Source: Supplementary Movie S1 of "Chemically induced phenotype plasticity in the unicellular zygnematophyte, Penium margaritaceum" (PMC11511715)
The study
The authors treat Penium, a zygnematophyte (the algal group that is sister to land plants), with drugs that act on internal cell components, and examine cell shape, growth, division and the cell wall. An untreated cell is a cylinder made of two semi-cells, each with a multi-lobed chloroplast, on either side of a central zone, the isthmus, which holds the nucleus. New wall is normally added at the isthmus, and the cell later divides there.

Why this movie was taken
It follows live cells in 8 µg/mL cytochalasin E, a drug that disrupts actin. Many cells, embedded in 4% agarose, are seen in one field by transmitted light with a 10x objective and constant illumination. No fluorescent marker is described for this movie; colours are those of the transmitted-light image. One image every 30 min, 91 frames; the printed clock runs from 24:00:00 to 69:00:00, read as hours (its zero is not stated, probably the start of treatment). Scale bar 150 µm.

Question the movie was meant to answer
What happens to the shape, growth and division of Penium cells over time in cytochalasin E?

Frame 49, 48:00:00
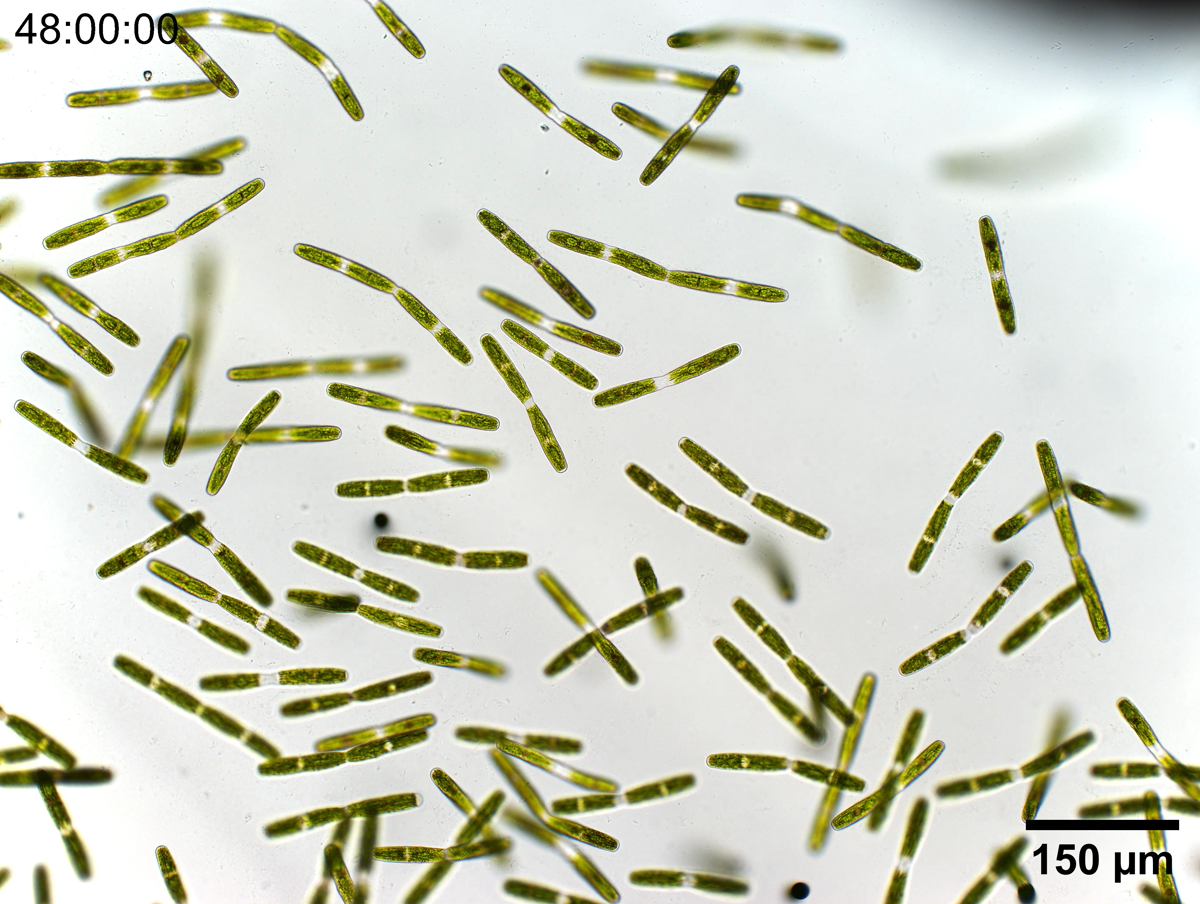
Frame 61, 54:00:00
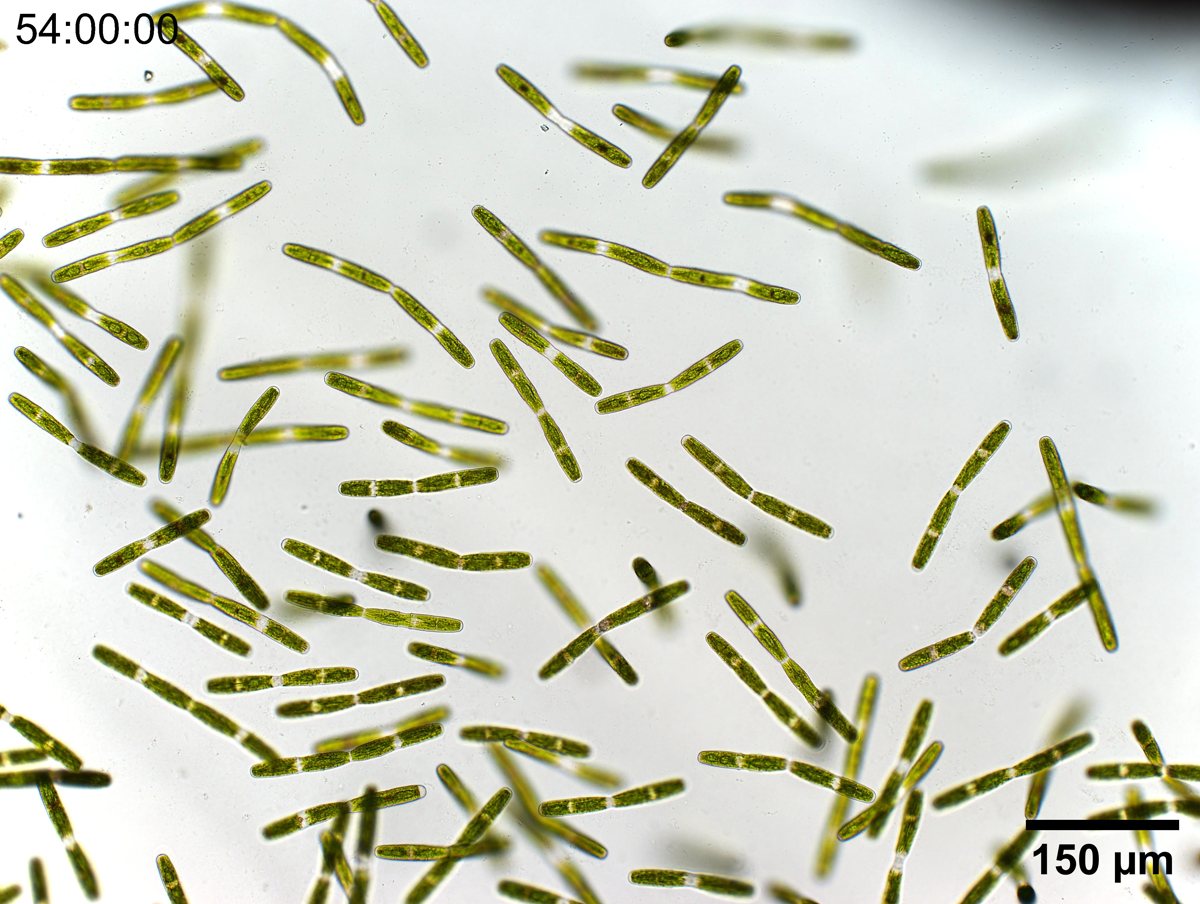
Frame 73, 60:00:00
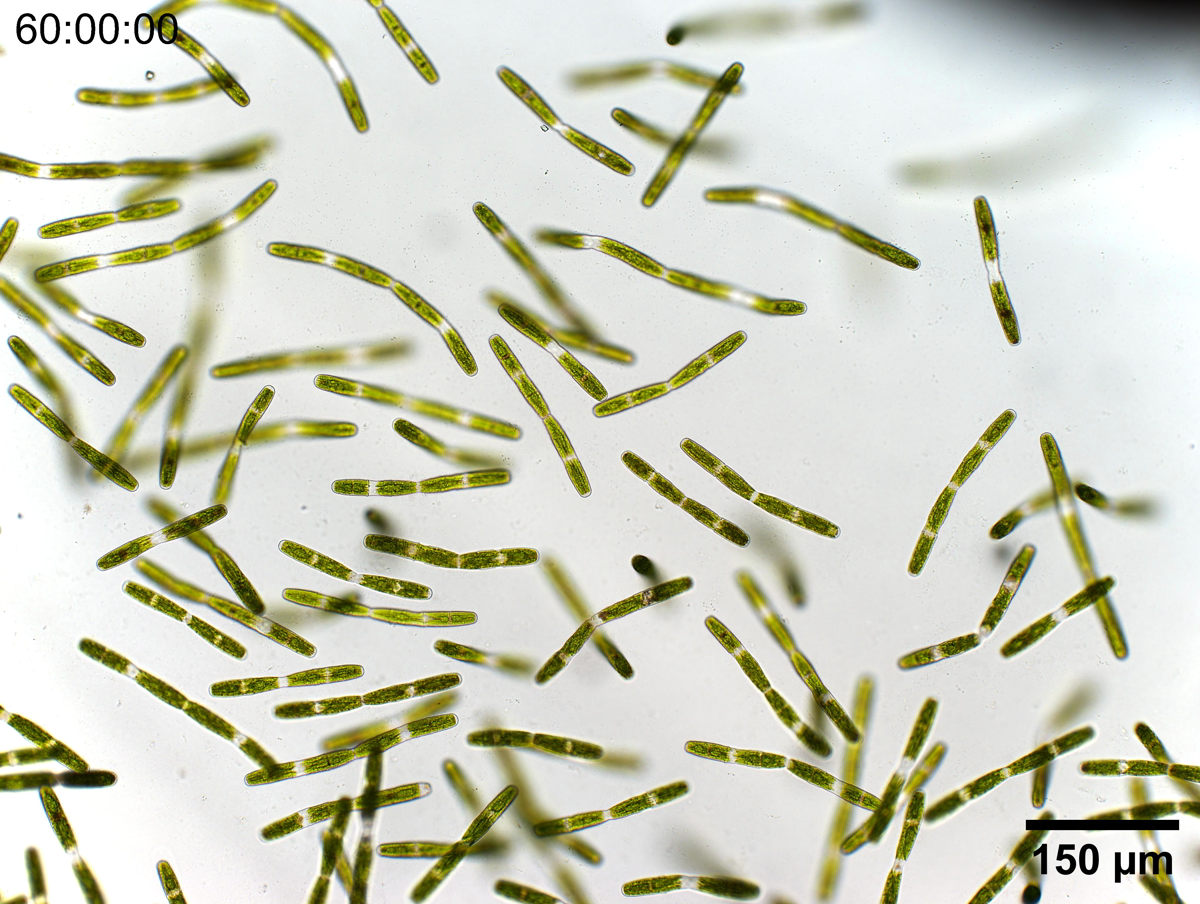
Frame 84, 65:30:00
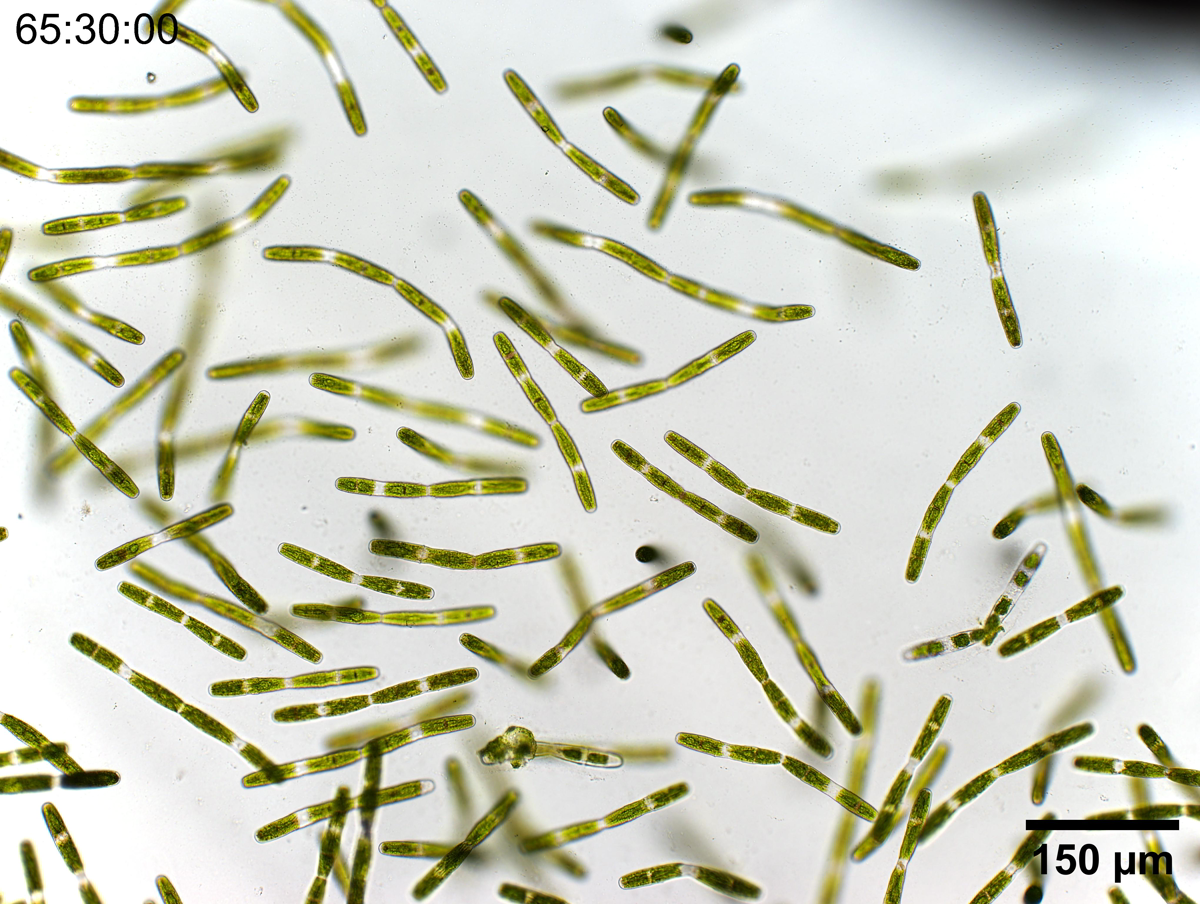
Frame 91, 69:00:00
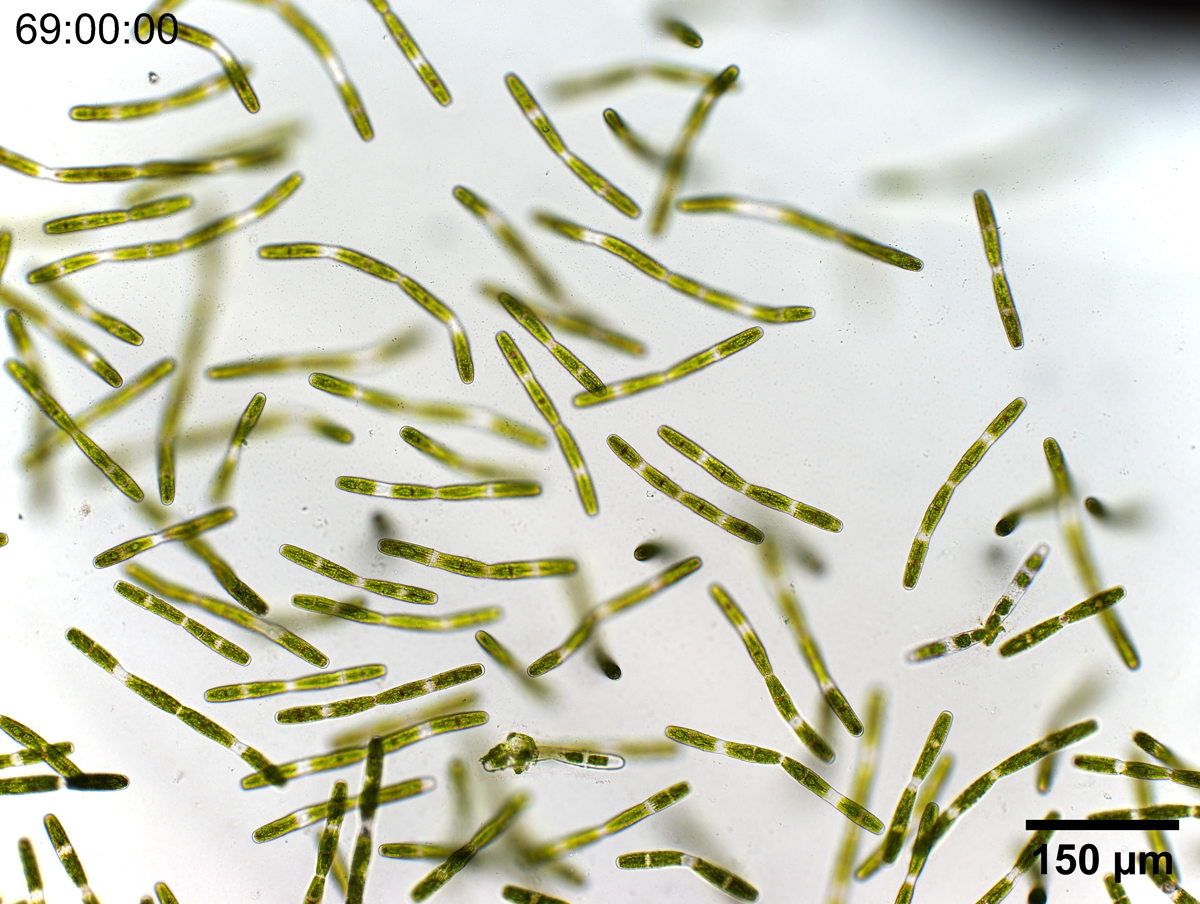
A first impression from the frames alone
The second burst may have broken within one daughter rather than at the shared waist. Seen: after the burst (between 62:30 and 63 h) the lobed mass of contents sits over one half of the pair, toward its outer part, while the other half is a clear wall with remnants. The mass is not clearly centred on the waist, unlike the first burst, where contents spilled at the bent waist. Inference: the weak point could be the young wall of that daughter's own isthmus. The other half still emptied within the same frame interval, so the halves may have been connected, which would then be stronger evidence for incomplete cytokinesis than a break at the shared junction.

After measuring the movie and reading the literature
A drugged alga pair bursts off-centre
In an actin drug, one of two bursting pairs of joined algal cell units spilled its contents not where the units join but about 37 µm away, at the middle of one unit, while the other unit shrank inside its wall without spilling; the cause is untested.

What could not be tested comes first: no dye crosses the waist, no label marks the wall, there is no untreated movie, and frames are 30 min apart. Cause and connection are therefore inference.

Penium cells in cytochalasin E keep growing without separating, giving chains whose units meet at a waist where division should have finished. By eye I saw two pairs burst. The question is whether the second broke inside one unit. One of the two did.

In frame 78 pale bands mark the middle of the left unit, the waist and the middle of the right unit at x = 501, 537 and 574. By frame 79 the pair has moved about 8 px while neighbours moved 1.6 px or less, so the left band should be near 510 and the waist near 548. New green material lies on both sides of the cell at 509 and 512: 455 of 552 pixels are within 12 px of the left band and none are within 12 px of the waist. Six threshold pairs and two frames leave this unchanged; even without the shift only 17-62 of 410-674 pixels approach the waist. The first burst, measured likewise, spills about 10 px from its waist.

The first reader's account needs one correction. The other unit did not empty: its chloroplast blocks shrank to about half and stayed beside its own middle. It evidently lost turgor in the same interval, although wall width did not change. A shared or leaky waist fits, but no contents flowed toward the break, and the right unit's wall shows a gap at its own middle in three frames, so separate failure remains open. The paper already says septum formation is arrested; this adds little.

Why there? The band is probably the unit's isthmus, which in these chains holds new wall, an altered lattice and a CFDA signal. Against this, there was no bulge beforehand, nothing labels the nucleus or wall, pale gaps also occur elsewhere in normal cells, and growth at this band was not shown. A deeper cell crossing exactly beneath it may have pressed there.

The nearest known result is rupture at the isthmus in oryzalin (PMC3904706). The source passages and figures I examined do not mention these bursts, and S2 gives only a weak negative.

Verdict: off-waist rupture is well supported in one event of two; young wall as the weak point and a shared lumen are plausible and untested. It is a new case of a known kind.

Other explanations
1. Break at the waist, contents running along the outside: about 5%. Against: 0 pixels within 12 px of the registered waist at every threshold. For: only the unlikely unshifted registration puts any (17-62 px) near it. 
2. Break on the left unit's inner flank: about 10%. For: the dome reaches x = 528. Against: both patches centre on 509-512. 
3. Independent failure of the right unit: about 30%. For: its wall edge is locally pale at its mid-band in frames 79, 80 and 85 (minimum intensity 139, 142 and 167, against roughly 50-115 on most of that side). Against: no new green material there (0 px); it may be an old/new wall boundary. 
4. Pressure from neighbours as trigger: about 30%, compatible with the location. A deep blurred cell crosses under the left mid-band, another under the waist, and the left unit's focus changed from frame 66 to 78. Untested. 
5. Mass belongs to the underlying cell: below 3%; its blurred body remains in frame 79 onward. 
6. Drift or splice: not supported; neighbours move 1.6 px or less. 
7. Lamp, embedding or age rather than the drug: cannot tell without an untreated movie.

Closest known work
Nearest: PMC3904706 (opened in passages). Penium in oryzalin swells at the isthmus, and after 96 h 'the protoplast and cell wall often ruptured at the isthmus'; about 20% of cellulase/oryzalin cells ruptured there under coverslip pressure. Same: species and likely rupture site. Differs: microtubule drug, single cells, swelling first. Left as new: one event in a cytochalasin pair, without visible swelling, where the break chose one unit's middle over the waist, and the partner shrank without spilling. 
PMC11511715 (source, opened): swelling, not rupture, in the passages read. 
PMC7360812 (opened in passages): APM swelling, and multinucleate filaments in hyperosmotic medium; no rupture site in those passages. 
PMC4844280, PMC10332397: search results only, not opened.

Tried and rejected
Automatic burst search by frame difference and green loss/gain: swamped by gliding and growing cells, and it did not isolate the second burst, so the count of two is by eye. Wall width as a turgor measure: 19.25 px in frames 78-80, no change at the burst, so it gives no support for turgor loss; 23.25 at frame 91 is probably focus. Pre-burst distances: confounded by focus and an underlying cell. Pale tips near (400, 770) in S1: slow clearings, not bursts. S2 candidates: overlapping or separating cells.

